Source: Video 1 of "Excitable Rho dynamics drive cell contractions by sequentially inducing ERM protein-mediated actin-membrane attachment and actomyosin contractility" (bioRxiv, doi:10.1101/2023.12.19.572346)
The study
The authors film cultured human endothelial cells (HT-HUVEC, umbilical vein endothelial cells immortalised with hTERT) carrying fluorescent reporters, and ask how the activity of Rho-family GTPases and their downstream targets relates to local movements of the cell edge.

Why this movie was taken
It is part of the basic description of how these cells behave when plated sparsely on a uniform collagen-coated surface, with no directional cue; no drug treatment is mentioned. One cell stably expressing the RhoB sensor, a FRET probe that is mainly at the plasma membrane, is shown in a single greyscale panel. Only the YFP-FRET channel is displayed, not the FRET/CFP ratio, so brightness shows where the probe is and outlines the cell; it is not a readout of Rho activity. Images were taken every 25 s; the printed clock runs from 0 to 62 min. Scale bar 20 µm.

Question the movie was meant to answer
How do the outline and position of an unstimulated, sparsely plated cell behave over about an hour, and where and on what timescale does any edge movement occur?

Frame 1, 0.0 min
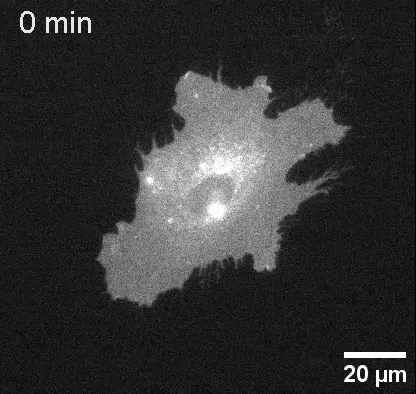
A single endothelial cell lies spread on collagen with no neighbours to contact and no cue telling it which way to go, so any polarity must come from within. In cells like this, Rac- and Cdc42-driven actin assembly is known to push out flat lamellipodia, integrin adhesions hold them down, and Rho-driven myosin II contraction pulls the edge back. The movie asks where and how fast these opposing activities move the edge, and whether the whole cell travels as a result. The RhoB sensor serves here as a membrane marker: its brightness traces the cell, not Rho activity.

The cell has no single front. Broad lobes extend in several directions, the longest axis spanning roughly 90–100 µm, and the edge between them curves inward. Thin strands project from some of these concave stretches, especially along the lower margin and beside the deep notch facing the right side. They are probably retraction fibres, membrane tethers left at adhesions as the edge withdrew, though filopodia cannot be excluded in one frame. The nucleus appears as a dimmer oval, flanked by bright sensor pools that are probably Golgi or endosomal membranes. The outline suggests a mix of advanced and withdrawn sectors; later frames must show which are moving.

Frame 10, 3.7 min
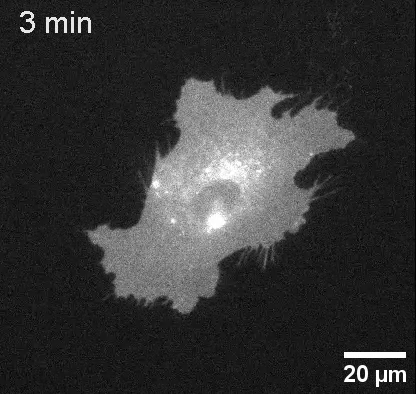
The cell remodels its edge locally within minutes, with neighbouring sectors doing opposite things. The blunt lobe on the lower margin narrows to a spike by about 2.5 min, then its body pulls back roughly 5–7 µm in under a minute, leaving thin straight strands where its tip had been. This supports the retraction-fibre reading: contraction, probably Rho- and myosin II-driven, seems to outpace the release of some adhesions. The upper-left flank also draws in, to a smoother concave arc.

Next to the collapsing lobe, the lower-left lobe pushes about 10 µm into the former bay, its rim briefly bright at 2.5–3.3 min, probably a membrane fold or ruffle. The margin below the right-hand notch advances several micrometres, and its inner end partly fills. Rac-driven actin assembly is the likely motor, though this probe cannot show it. Gains and losses lie side by side, so no stable front has formed; the perinuclear membrane pool shifts only about 3–4 µm.

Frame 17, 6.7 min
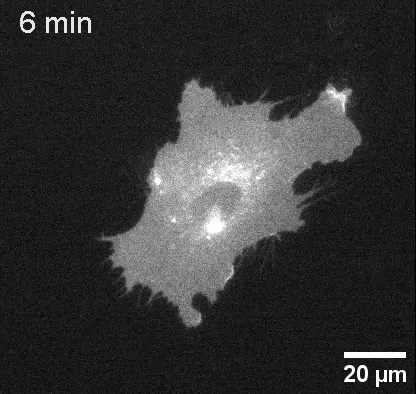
The cell now extends mainly through its upper-right lobe while the opposite end begins to withdraw, a first hint of asymmetry along its long axis. The upper-right lobe widens: its upper corner advances up to about 9 µm and its underside moves several micrometres into the right-hand notch. Bright rims appear there at 5.0–5.8 min, and by 6.7 min the corner is intensely bright. This is probably membrane folding into a ruffle, as Rac-driven actin growth outpaces new adhesion, rather than a local change in Rho activity.

The lower-left lobe draws its outer side in by about 5–6 µm, leaving a thin spike and a scalloped margin. The scallops suggest contraction between surviving adhesions. Yet its inner flank still advances and a small knob extends beside a new cleft, so the lobe is not simply a rear. The upper-left bay partly fills, while a point on the top margin collapses. The nucleus and perinuclear pools barely shift, so edge turnover has not become clear cell travel.

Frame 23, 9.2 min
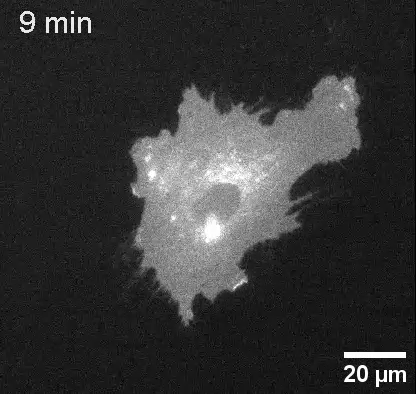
The cell opens a new protrusion on its upper-left flank while the lower-left lobe beside it retracts, so the axis suggested earlier does not hold as a single front and rear. The flank starts to bulge by 7.1–7.5 min and gains about 7–8 µm. Its rim brightens sharply at 8.3 min, breaks into folds by 8.7 min and largely flattens by 9.2 min. That sequence fits a lamellipodium, probably Rac-driven, whose unanchored edge lifts and folds back as a ruffle. New spots behind the rim could be leftover folds or engulfed vesicles.

The lower-left lobe withdraws about 8–10 µm, roughly 3–4 µm/min, leaving faint strands; this steady loss suggests progressive adhesion release under contraction. The knob below it thins to a spike, yet the lobe's inner flank still advances about 4–5 µm, its rim brightening intermittently. The upper-right corner ruffles repeatedly for only a few micrometres of net gain. The nucleus stays nearly in place, but the exchange of territory is not balanced: the centre of the cell's footprint has moved about 5 µm toward the right since the start.

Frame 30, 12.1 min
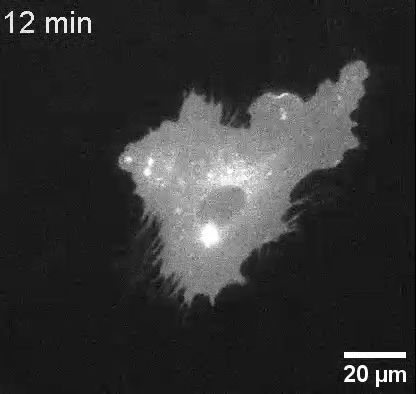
The cell now withdraws along most of its lower-left side while extending along its top and upper right, so a diffuse asymmetry returns, though still without a single front. The lower-left margin draws in by up to about 8 µm, with much of the loss by 10.8 min, when the bottom spike shortens too. It leaves a comb of fine strands, which suggests contraction pulling the edge past many small adhesions that have not let go. The lobe's inner flank, advancing until 10.0 min, now slips back.

On the top margin, a rim brightens from 9.6 min, before a rounded lobe swells out by 11.2 min and gains about 5–6 µm. This is probably a Rac-driven lamellipodium that ruffled first, then anchored. The stretch beside it loses about 4 µm, so opposing programmes stay confined to micrometre-scale sectors. The upper-right tip lengthens but narrows.

Two spots in the left flank persist while its edge advances, favouring vesicles over folds. The nucleus barely moves, yet the sectors add up: since the start the centre of the footprint has shifted about 8 µm toward the upper right, at nearly constant spread area, with the nucleus lagging behind.

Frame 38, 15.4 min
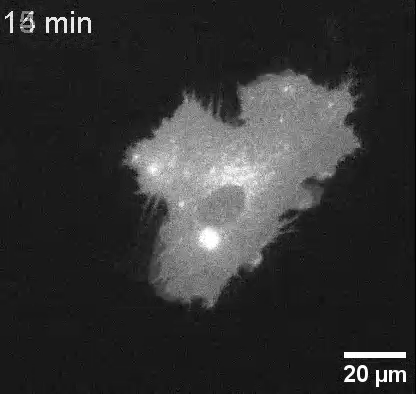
The cell reverses part of its lower-left retreat, and several protrusions start almost together after 14.1 min. The lower-left margin, still comb-like at 14.1 min, fills in by 15.0 min and then advances to a smoother rim, about 4–6 µm in all. It spreads over its own retraction fibres, whose surviving adhesions probably give new actin assembly a foothold. Meanwhile the right-hand notch, quiet until 14.1 min, pushes out a lobe of roughly 8–9 µm. The dim outer margins may partly reflect blending of successive frames, as the overlapping clock digits show.

The top lobe gains 7–8 µm less directly: its rim folds back at 12.5 min, brightens along its length at 13.7 min, then flattens into a broad dome, supporting the ruffle-then-anchor reading. Beside it, the upper-right tip thins and withdraws about 8 µm, leaving strands. Lost tension there might have helped the distant edges protrude, but that is a guess. The nucleus stays put.

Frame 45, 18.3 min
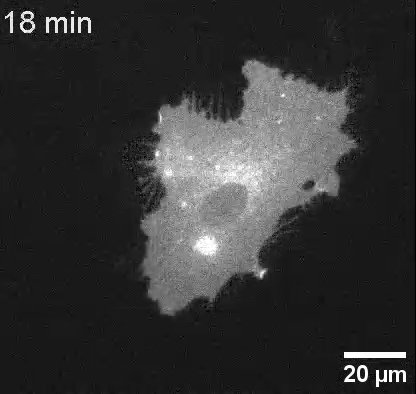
The cell pulls in the left-flank protrusion that opened around 8 min while pushing out on either side of the concavity this creates. The flank withdraws about 10 µm at a fairly steady 3–4 µm/min, leaving a dense fan of strands; this fits sustained contraction, probably myosin II-driven, past adhesions that still hold. Its bright spots move inward with it, consistent with vesicles carried along by the cortex. Just below, the lower-left margin gains about 5–7 µm at its upper side, and above, a small square shoulder advances, its rim bright at 18.3 min.

The top lobe shifts its growth sideways: after its rim brightens at 15.8 min, the left corner extends about 7 µm while its right shoulder draws back. At the right-hand notch, two sectors of the same cell close around the cleft between them, enclosing a small gap by 17.5 min. The nucleus stays within about 1 µm, so the cell still reshapes without travelling.

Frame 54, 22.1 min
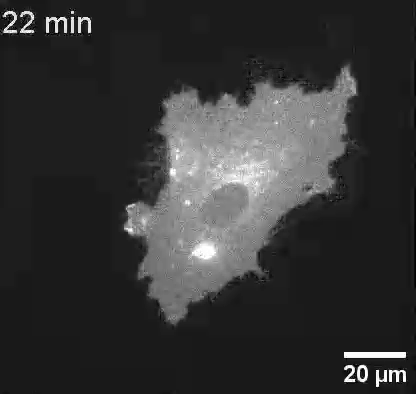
The cell redistributes growth along its top margin, refilling a bay it had emptied while giving up the lobe beside it. The bay stays concave until about 20 min, then a faint, thin sheet spreads over its strands by 20.8 min and becomes a small lobe about 7–8 µm farther out by 22.1 min. This again fits actin assembly, probably Rac-driven, reusing surviving adhesions. The adjoining top lobe holds, then loses roughly 8 µm, mostly after 20.8 min, leaving strands, as the upper-right corner pushes out about 7 µm with a bright, probably folded, tip.

Below the left flank, whose withdrawal slows to about 4–5 µm, a narrow knob extends roughly 7 µm. Its bright folds at 19.1–19.6 min give way to a bright core and then a bright outer rim, suggesting repeated ruffling with incomplete anchoring. The right-hand lobe advances briefly until 19.6 min, then retreats as the enclosed gap nearly closes. The nucleus remains in place: minutes-long edge cycles still largely cancel out over this interval.

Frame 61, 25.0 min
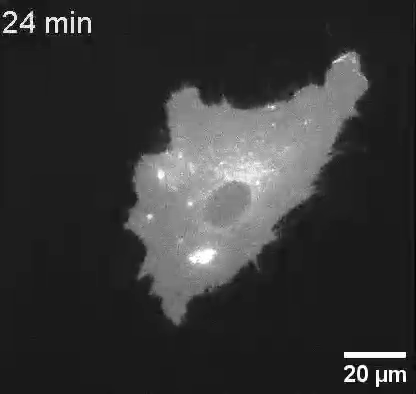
The cell reverses its left-flank retreat, with new protrusion spreading along the edge from the knob. By 23.3 min the corner between knob and flank fills, by 24.1 min the edge runs diagonally across the former concavity, and by 25.0 min a smooth-edged lobe stands about 8–10 µm farther out. This lateral spread over ground that held retraction fibres suggests that actin assembly, probably Rac-driven, recruited neighbouring edge and reused remaining adhesions. The knob's tip stays in place, so it was better anchored than I suggested. Its bright folds give way to one lasting spot, perhaps an engulfed vesicle, while the flank's spot moves outward about 4 µm.

Elsewhere, the top lobe collapses about 7–8 µm into a smooth concave arc, and the right-hand lobe withdraws about 5–6 µm, leaving a fringed margin. Between them, the upper-right corner roughly doubles in width, its rim intermittently bright. The cell is protruding at opposite sides at once. Its nucleus shifts by no more than about 1 µm but is not still: since about 15 min it has turned by roughly 20°, bringing its long axis close to that of the cell. In other cells perinuclear actin cables reorient the nucleus (PMC5974301); whether they act here is a guess.

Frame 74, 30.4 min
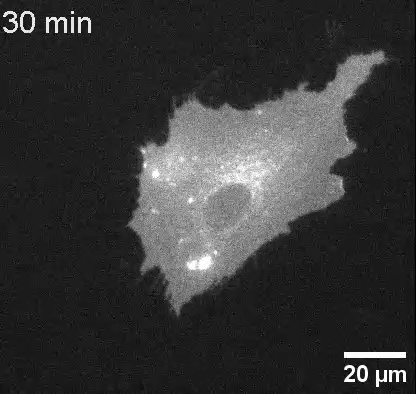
The cell reverses its right-hand retreat, in two sectors rather than one continuous front. The margin stays fringed with strands until about 26.6 min, then advances over them, fastest from 27.5 to 29.5 min. It gains roughly 8–10 µm, and bright rims mark both lobes by 30.4 min. Actin assembly, probably Rac-driven, again seems to reuse surviving adhesions. The edge between the lobes lags as a cleft, so control of protrusion is local even here.

The upper-right corner, broad and ruffling at 25.0–25.8 min, narrows into a stalk while its tip extends sideways about 8 µm after 28.7 min; its sides contract as its end grows.

The left-flank lobe largely holds the ground it won. It first grows upward by about 5 µm, its outer rim bright at 26.2 and 27.1 min; its upper corner then rounds into a knob and shrinks to a blunt point by 28.7 min, but the flank itself gives back only about 2–3 µm by 30 min. Adhesions beneath the main lobe therefore probably hold better than those at its newest corner. The upper-left and bottom tips lose about 5 µm, leaving strands. The nucleus stays within about 1 µm, so protrusion has shifted sides without the cell body following.

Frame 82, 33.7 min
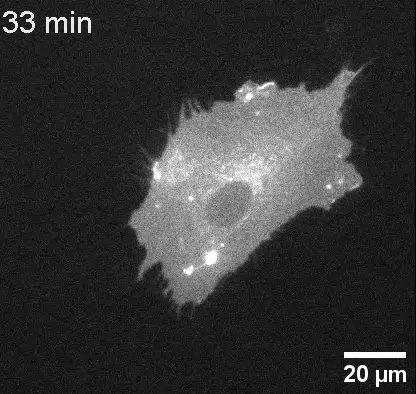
The cell moves protrusion to its top margin while retracting the flanking upper-left and upper-right corners. From 30.8 min small scallops spread along the concave top edge, merging by 32.0 min into a dome 7-8 µm farther out. The advancing scallops carry no bright rim; a short bright line first marks the dome's left shoulder at 32.0 min, folds run along the whole rim at 32.5 min, and these gather into spots by 33.7 min. So ruffling can follow advance as well as precede it, and my ruffle-then-anchor sequence is not a general rule. Actin assembly, probably Rac-driven, seems to outrun adhesion here.

The lower right-hand lobe gains about 6 µm by cycling roughly every minute between folded and flattened rims. A spot behind it persists from 31.6 min, perhaps a macropinosome, and the cleft above fills.

The upper-right tip withdraws about 9–10 µm, leaving a strand, as expected if contraction outpaces adhesion release. The upper-left corner loses about 5 µm, mostly after 32.5 min, but its bright spot stays put. The bright pool below the nucleus separates into two linked bodies, probably remodelling endosomes. The nucleus moves only about 1 µm.

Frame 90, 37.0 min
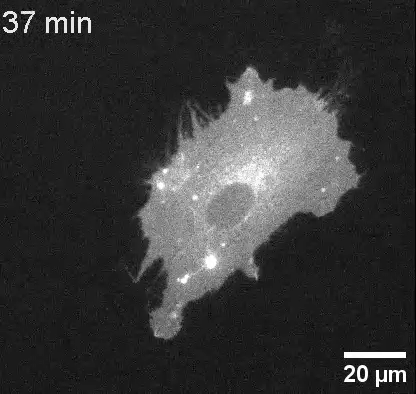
The cell swaps which end of its long axis leads, extending its bottom lobe as the upper-right tip collapses. The tip loses about 13-14 µm, mainly after 34.1 min, leaving a fringe of strands, as expected if contraction outpaces adhesion release. From 35.0 min the bottom lobe sends out a narrow neck that gains roughly 11 µm; its end alternates between knob, spike and rounded pad, suggesting repeated protrusion with unstable anchoring. A second protrusion starts on the lower margin by 35.4 min, grows about 8 µm, then narrows to a spike.

On top, bright folds peak at 35.0 min before a lobe spreads about 5 µm beyond them and turns angular by 37.0 min. Here ruffling again precedes advance, probably Rac-driven. The bright cluster stays behind the new edge, as retained folds or internalised membrane.

The right-hand spot persists, supporting a vesicle, and the lower perinuclear body shifts about 3 µm toward the new neck. The nucleus moves less than 1 µm, so the switch has not yet carried the cell body.

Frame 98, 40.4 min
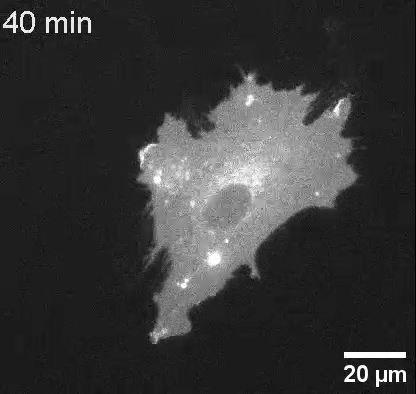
The cell restarts protrusion on its upper-left flank, and new growth spreads along the edge from a small starting site. A knob bulges by 37.4 min and broadens by 38.3 min, its rim folds brightly at 38.7 min and largely flattens by 39.9 min; growth then moves upward beside the strand-filled bay, gaining about 8-10 µm overall. This fits a lamellipodium, probably Rac-driven, recruiting neighbouring edge. The corner where it began gains little after 38.3 min and folds again at 40.4 min, perhaps because anchoring lags. Small spots already lie behind this rim before the large fold, so they cannot all come from it.

Just below, the left margin withdraws by about 5–7 µm, leaving strands, so this side of the cell loses ground as fast as the flank above it gains. At the upper right, a finger extends about 6 µm over old strands while the adjoining edge retracts into a cleft.

The bottom lobe broadens but barely lengthens, so my earlier "swap" of leading ends was premature. The nucleus stays within about 1 µm.

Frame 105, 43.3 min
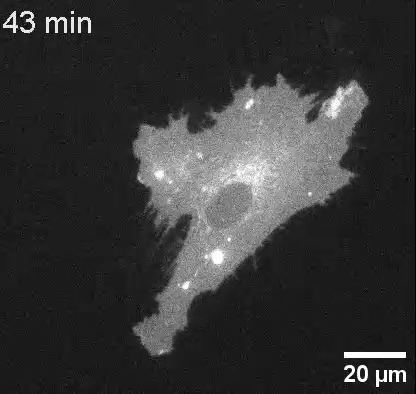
The cell hollows out its left side and lengthens along its long axis, extending at both ends rather than choosing one. Below the upper-left flank, the margin withdraws about 10 µm, fastest between 41.6 and 42.4 min, until a cleft lies within about 5 µm of the nucleus. A fan of strands marks where adhesions still hold, as expected from strong local contraction, probably driven by Rho and myosin II. A bright line at the cleft's inner end at 42.4–42.9 min may be membrane gathered by this rapid loss. The spike on the opposite margin also collapses to a faint strand.

At the upper right, the finger gains about 6–7 µm through repeated folding and widening. The bottom tip folds at 42.4 min, then spreads into a pad about 4–6 µm farther out. The upper-left corner, which I thought poorly anchored, flattens by 40.8 min and later fills outward by 5–6 µm. The nucleus still moves less than 1 µm, so elongation has not become travel.

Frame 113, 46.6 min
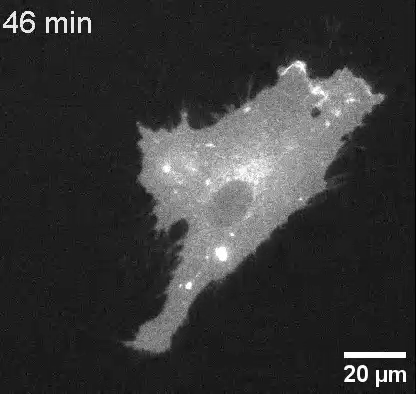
The cell concentrates protrusion at its upper-right end, the clearest leading region so far, while contraction trims the edges beside it. The finger widens into a lobe and gains about 5 µm. Its rim is bright at 44.5–44.9 min, largely flat along the outer edge at 45.4 min and bright again by 46.2 min, consistent with repeated ruffling, probably Rac-driven. Its earlier fold breaks up by 44.5 min into spots that persist, perhaps macropinosomes. The neighbouring top corner advances farther, by about 8–9 µm, and the two lobes meet by 46.6 min around a gap roughly 3 µm wide, with bright, probably folded or overlapping membrane where they touch.

The top margin withdraws about 5–6 µm into a smooth arc, and the right-hand corner loses about 8 µm. Both leave strands, as expected from contraction past surviving adhesions. The bottom lobe's neck narrows without its end letting go, and the cell reaches about 115 µm in length. The nucleus and lower perinuclear body shift only about 1–2 µm toward the upper right, too little to call travel.

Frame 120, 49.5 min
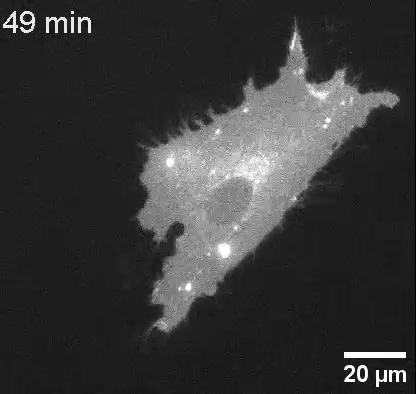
The cell breaks its broad upper-right front into narrow extensions, so the "clearest leading region" I described did not stabilise. The top corner, still bright-tipped at 47.4 min, extends a finger by 48.3 min, folds at 48.7 min, then tapers to a spike about 14 µm beyond its start. Actin assembly, probably Rac-driven, seems to continue at its end while the sides contract. The neighbouring lobe likewise loses much of its top edge but gains 4–5 µm at a narrow tip; the gap between the lobes closes by 48.3 min.

The bottom pad finally lets go, withdrawing about 6–7 µm and folding at its end, while the neck bulges roughly 5 µm on both sides. Released tension or returned membrane may help that widening, though this is a guess. The upper-left corner loses about 7–9 µm and the right-hand margin about 5 µm, leaving strands, while the lower left flank advances 4–5 µm. The nucleus moves less than 1 µm, so its earlier small shift has not become travel.

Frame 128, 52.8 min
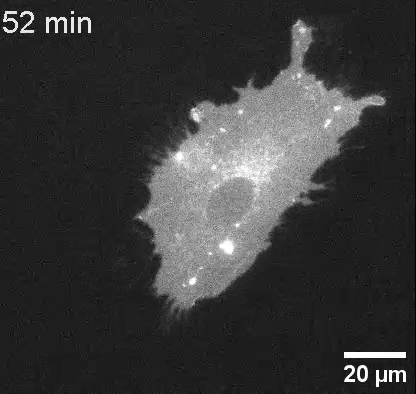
The cell shortens its lower end while spreading it sideways, so a narrow neck becomes a broad, blunt lobe. On the left, the deep contraction cleft shuts from its inner end outward: a bright arc appears there at 49.9 min, a long bright line runs down one lip at 50.4 min, and the last slit is gone by 51.2 min. A mottled patch left at the inner end fades to a faint spot, probably folded membrane flattening or being taken up. The bottom tip withdraws about 7–8 µm, mostly by 51.2 min, leaving strands. The lower-right margin meanwhile advances roughly 3–4 µm with brief bright rims, probably Rac-driven. Retraction and widening coincide again, which fits the tension or membrane-return guess without proving it.

At the top, the spike swells by 49.9 min into a stalk with a rounded, folding end but gains no length. The right finger shortens about 5–6 µm. A small bright knob appears among the upper-left strands at 50.8 min and joins a spreading sheet by 52.8 min, while the nearby corner loses about 5 µm. The nucleus stays put.

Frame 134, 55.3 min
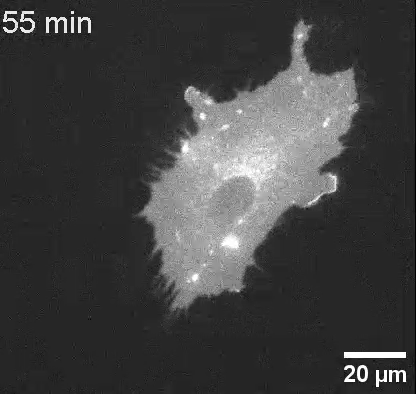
The cell restarts protrusion at three separate sectors, each pushing out a sheet where the edge had been spiky or narrow. On the right margin, strands still project at 53.3 min. Membrane webs across them by 54.1 min, and a rounded lobe stands about 7 µm beyond the former body edge by 55.3 min. The lobe's rim brightens only slightly at 54.9 min, then sharply along its length, so advance precedes probable folding here. Actin assembly, probably Rac-driven, again seems to reuse strand-marked adhesions.

At the upper right, the edge beside the finger gains about 7 µm while the finger shortens by up to 9 µm, mostly after 54.1 min; the narrow extension gives way to a broad front. The upper-left knob also gains about 6 µm, folding brightly at 54.5 min, while its older spot stays behind the rim.

The lower flanks draw in by up to 4–5 µm, leaving strands on the left. The nucleus shifts only about 1 µm.

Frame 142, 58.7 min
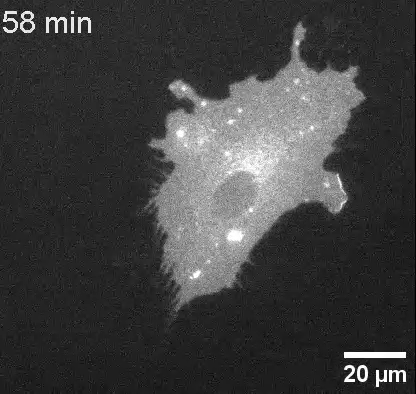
The cell opens a new protrusion on its strand-fringed upper-left flank while drawing in the margin below, so neighbouring sectors again do opposite things. A bulge appears around a bright edge spot at 55.8 min, rounds into a lobe by 56.6–57.0 min and gains roughly 7–9 µm, probably through Rac-driven actin assembly over surviving adhesions. The spot moves outward but stays behind the rim, consistent with an engulfed vesicle.

The upper-left knob stretches about 5 µm on a narrowing neck, folding at 55.8–56.6 and 57.4–58.3 min and flattening after each episode. The right-hand lobe collapses into folds by 55.8–56.6 min, leaves a lasting spot, perhaps a macropinosome, then spreads by 58.3 min toward the cell's lower end. Ruffling therefore interrupts protrusion without ending it.

The lower-left margin loses about 4–6 µm, leaving a comb of strands, as expected from contraction past adhesions. The nucleus and lower perinuclear body shift only about 1–3 µm toward the upper right, too little to call travel.

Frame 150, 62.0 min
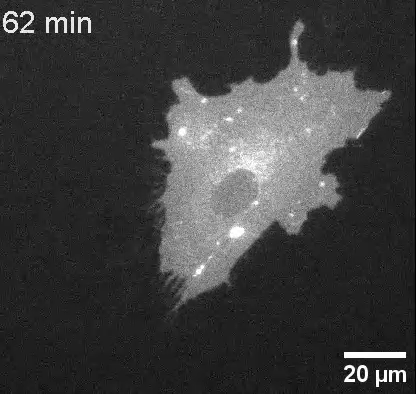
The cell ends the hour protruding along its right side while drawing in its lower flanks. The upper-right corner gains about 8-9 µm, more than half of it after 59.9 min. Short bright folds appear on its underside at 59.6 and 60.3 min, at the tip at 60.8 min, and at both by 62.0 min, so ruffling again accompanies advance rather than following a fixed order. On the lower right margin, a bulge visible by 60.3 min folds at 60.8 min and stands about 8 µm out at 62.0 min, with a new spot inside, perhaps a macropinosome. Rac-driven actin assembly is the probable motor for both. The lobe between them flattens its fold by 59.9 min, then shrinks about 2 µm to a scalloped edge.

At the upper left, the cleft beneath the knob fills by 61.6 min, merging knob and flank. The lower flanks withdraw a few micrometres, the left still leaving strands.

The nucleus moves no more than about 1 µm. Across the hour, local edge cycles lasting minutes reshaped the cell without a stable front. They did not cancel completely: at nearly constant spread area the centre of the footprint has moved about 14 µm toward the upper right, and the nucleus about half as far. That is slow, undirected drift rather than polarised migration.

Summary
This isolated endothelial cell reshapes itself by running protrusion and retraction side by side in sectors of its edge. In such cells, Rac-driven actin assembly is known to push the edge out, while Rho and myosin II pull it back past adhesions; neither activity is measured here. In one other cell of this line carrying a Rac sensor, Rac activity was clearly higher along advancing than retracting edge, which supports the inference. From the first minutes a lower lobe collapsed as its neighbour advanced. The left flank protruded (7–9 min), withdrew over a fan of strands (15–20 min), advanced again by 25 min, largely held to 30 min and then gave way. The top and right margins cycled similarly. From about 37 to 47 min the cell lengthened from about 94 to 115 µm, with a thin neck at its lower end. That end let go by 49.5 min and broadened, while the upper-right front broke into narrow extensions. Protrusion continued to 62 min.

Two slower changes lie beneath these cycles. The footprint's centre drifted about 14 µm toward the upper right, with the nucleus lagging at about 7 µm. Between about 15 and 25 min the nucleus also turned by roughly 20° into line with the cell's long axis.

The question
For this cell, the movie answers clearly. The outline changes continually, and any part of the edge can move. Sectors several micrometres to about 20 µm wide gain or lose roughly 5–10 µm in one to four minutes, at up to about 3 µm/min. Edge motion loses its memory within about 4 minutes and tends to have the opposite sign about 8 minutes later; 7–9, 15–20, 22–25 and 27–30 min show such episodes best. No front lasts, and even the leading region at 46.6 min breaks up by 49.5 min. Position changes more slowly: spread area stays near 3,100–3,400 µm², about 73% of the starting footprint is still covered at 62 min, and the 14 µm drift comes mostly in the first 12 and last 20 min. The answer is only partial for the population, since this is one cell, and Rho activity cannot be read from it.

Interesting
The cell often re-extends over its own retraction fibres (14–15, 20–22, 26–30, 53–55 min). Surviving adhesions may act as a short-term memory of past territory. I am moderately sure that the paths are reused, less sure of the cause. Paxillin imaging, with laser cutting of fibres, would test this.

Ruffles often leave lasting bright spots behind the rim (31.6, 44.5, 58 min), possibly macropinosomes, which are known to arise from closure of ruffles (PMC4689489), returning membrane and probe inward. I am moderately sure; retained folds remain possible. Fluorescent dextran uptake and a macropinocytosis inhibitor would distinguish them.

The bright body beside the nucleus moves from about 6 µm to 18–19 µm from the nuclear centre by 25–30 min, before the lower neck starts to grow at 35 min, so it does not simply follow that extension. It then divides: the larger part returns to about 12 µm by 62 min, while the smaller part moves into the neck, about 28 µm out at 46.6 min, and edges back after the neck lets go. RhoB is known on endosomes (PMC5852563), so these may be endosomal compartments. The movement is clear, but their identity and role are guesses. Rab7, Rab11 and Golgi markers, plus microtubule depolymerisation, would test them.

